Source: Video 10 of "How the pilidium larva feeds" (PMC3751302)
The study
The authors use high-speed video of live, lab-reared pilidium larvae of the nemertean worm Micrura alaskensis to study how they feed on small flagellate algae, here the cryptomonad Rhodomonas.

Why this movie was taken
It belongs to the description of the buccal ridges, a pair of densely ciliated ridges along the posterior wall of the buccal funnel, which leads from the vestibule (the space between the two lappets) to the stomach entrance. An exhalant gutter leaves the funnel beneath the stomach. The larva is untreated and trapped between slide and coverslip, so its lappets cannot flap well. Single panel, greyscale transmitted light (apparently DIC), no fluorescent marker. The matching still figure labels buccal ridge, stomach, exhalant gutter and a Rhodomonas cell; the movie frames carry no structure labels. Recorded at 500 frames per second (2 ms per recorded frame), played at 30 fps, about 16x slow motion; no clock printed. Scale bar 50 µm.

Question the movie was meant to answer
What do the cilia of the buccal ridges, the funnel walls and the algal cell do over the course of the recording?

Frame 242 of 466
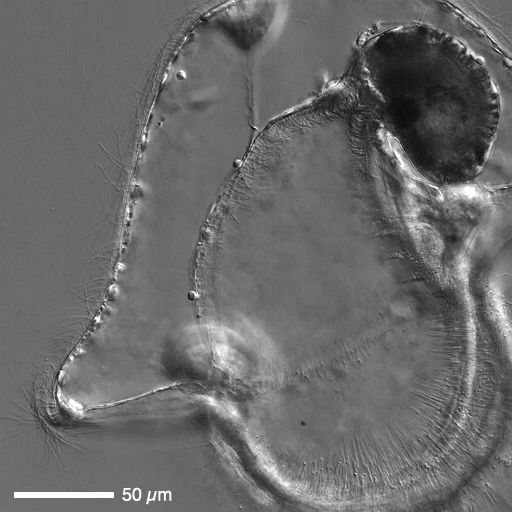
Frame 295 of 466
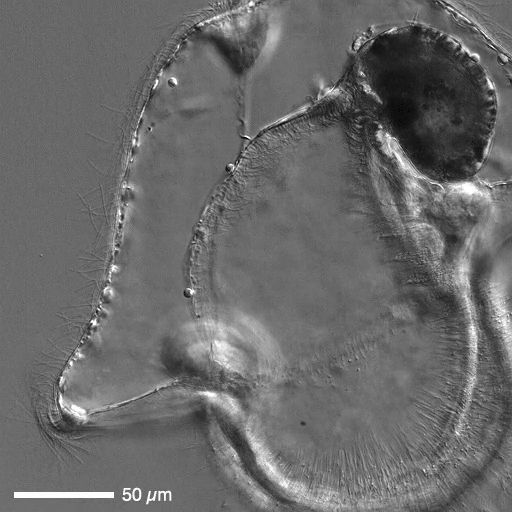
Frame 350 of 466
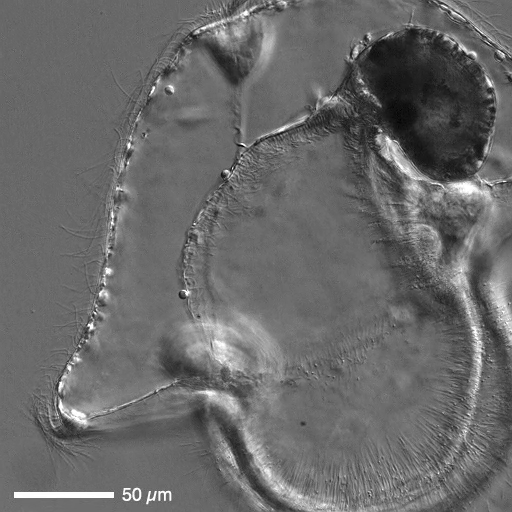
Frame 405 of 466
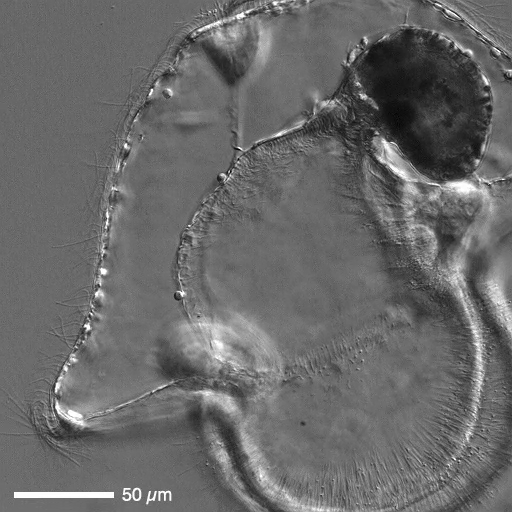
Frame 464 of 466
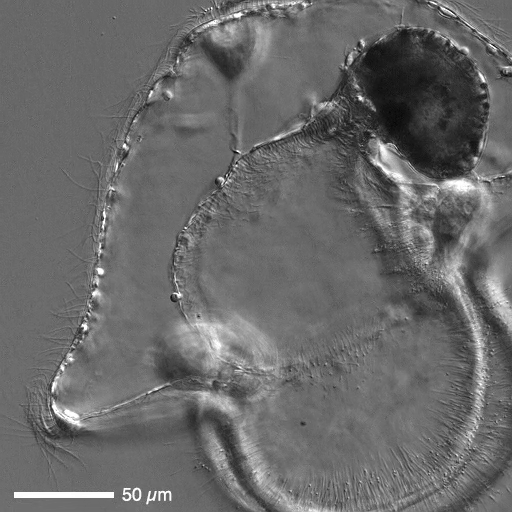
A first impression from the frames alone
Food travels toward the stomach while the ridge metachronal waves travel away from it. Seen: the probable alga moves about 50 µm along the ridge tips toward the stomach at 130-200 µm/s, while tufts travel away from the stomach at about 0.5 mm/s. Inference: the wave could be antiplectic relative to a stroke toward the stomach. The stroke could instead lie across the ridge, with a recirculating current carrying the cell. The visible wave does not push the cell.

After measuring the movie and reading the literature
Food moves against the ridge's ciliary waves
In two worm larvae, waves of ciliary beating run along a feeding ridge away from the stomach while captured algae move past the ridge toward the stomach, so the food is not riding the wave; what does carry it was not tested.

The decisive tests cannot be run here: no movie resolves the three-dimensional stroke on the ridge that shows the wave, and none contains passive tracers near it. One test went against the main-movie track: an unguided search follows the expected streak but does not beat a shuffled null. What follows is about directions, not cause.

The larva has noticed an alga in its feeding chamber, and a ciliated ridge leading to the stomach entrance has begun to beat hard. The first reader saw waves on the ridge run away from the stomach while the alga moved toward it. I find this in 4 of 4 measurable approaches, in two larvae.

In the main movie the wave after activation has a frequency of about 38 Hz, a wavelength near 10 µm and a speed of 0.30-0.41 mm/s. Its direction holds on three parallel lines, disappears when frames are shuffled and flips when time is reversed; about 13 frames cover each beat. The alga, tracked from hand-placed anchors, covers about 43 µm at 106-164 µm/s. It is out of focus and barely visible around frames 240-265, so its depth, its contact with cilia and its identity across that gap are not certain.

Video 11 removes most of that doubt. A clearly visible cell travels 67 µm stomachward at 74 µm/s through waves going the other way, and two later approaches do the same at 59 and 49 µm/s. All six windows without the cell on the lines give waves away from the stomach.

Food is therefore not riding the wave. The paper reports that the ridge beats across itself into an exhalant gutter, and shows one plastic bead leaving that way. With a sideways stroke, wave direction need not predict transport; I put this at about 0.65. A partly stomachward, antiplectic stroke remains possible, since my single-cilium analysis was indecisive. What carries the food is less clear. The authors favour a draught caused by the ridge, but in Video 11 the longest approach happened while the ridge beat at only 9 Hz, and speed did not rise with beat rate. Other wall cilia may contribute.

The authors plotted the opposition in Fig 6E' and Fig 7D; in the passages read I found no remark on it. More widely it is ordinary: waves across the stroke are the commonest form in ciliary bands, and in zebrafish nasal cilia flow is independent of wave direction. What remains new is an explicit, measured statement for this organ in two larvae.

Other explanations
1. Antiplectic or oblique wave with a stomachward stroke component (about 0.25). For: transport opposes the wave; by eye, fine stripes between wave lines in Fig 6E' slope stomachward. Against: published gutter-directed stroke. Own test indecisive (away/toward near 1 at 1.2-2.5 µm before activation).
2. Other funnel-wall cilia or a recirculating current as carrier (about 0.35; compatible with the diaplectic reading). For: transport during slow ridge beat; the authors leave wall handling open. Not tested.
3. The alga swims or jumps there itself as sole cause (about 0.05). Against: steady approach in 4 of 4; the abrupt jumps plotted in Fig 7D mostly lead away from the stomach. No killed-cell control.
4. Aliasing or drift makes the wave direction (<0.02): 13 frames per beat, shuffle and reversal controls.
5. The main-movie streak is not the alga (about 0.15). For: the visibility gap and the failed null test. Against: a defocused ring follows from the sharp cell and reaches the corner. Video 11 does not depend on it.

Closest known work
Nearest: PMC3751302 (source; passages opened): same movie, both motions plotted, gutter-directed stroke reported; directional contrast not stated in the passages read.
PMC9940908 (opened at keywords): zebrafish nose cilia; left and right noses differ in wave direction but not flow direction, and the model finds flow virtually independent of wave direction. Same principle, different organ, with tracers.
PMC7017327 (opened at keywords): review; most ciliary bands have waves across the stroke (dexioplectic, some laeoplectic), ctenophore combs antiplectic. Same kind; pilidium ridge not treated in the passages read.
PMC7576154 (abstract only): antiplectic swimming appendages generate thrust.
Left as new: only the explicit statement and numbers for wave against food on the pilidium's buccal ridge, in 2 larvae.

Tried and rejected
Unguided path detection of the main-movie streak: right course, but failed its shuffled null; the null also scatters bright drifting tissue, so it may be unfair, but it was not passed. Fine-stripe Fourier analysis for single-cilium direction: indecisive. Whole-field darkest-spot tracking in Video 11 jumped to the stomach, replaced by kymograph path tracking. Video 11 windows within frames 301-600 gave 'toward' on two of three lines (0.41, 0.09) where the cell streak crosses; not taken as wave reversal, since cell-free windows before and after all gave 'away'. Beat analysis during the first Video 11 approach includes the cell streak (ratio only 1.9). Video 9 kymographs gave no usable test. Video 11 is decoded at 100 fps, so frequencies hold only if below 50 Hz; Fig 7D agrees on direction. The Fig 6E' time bar and the movie's frames per beat do not match exactly by eye: speeds, not directions, carry this uncertainty.

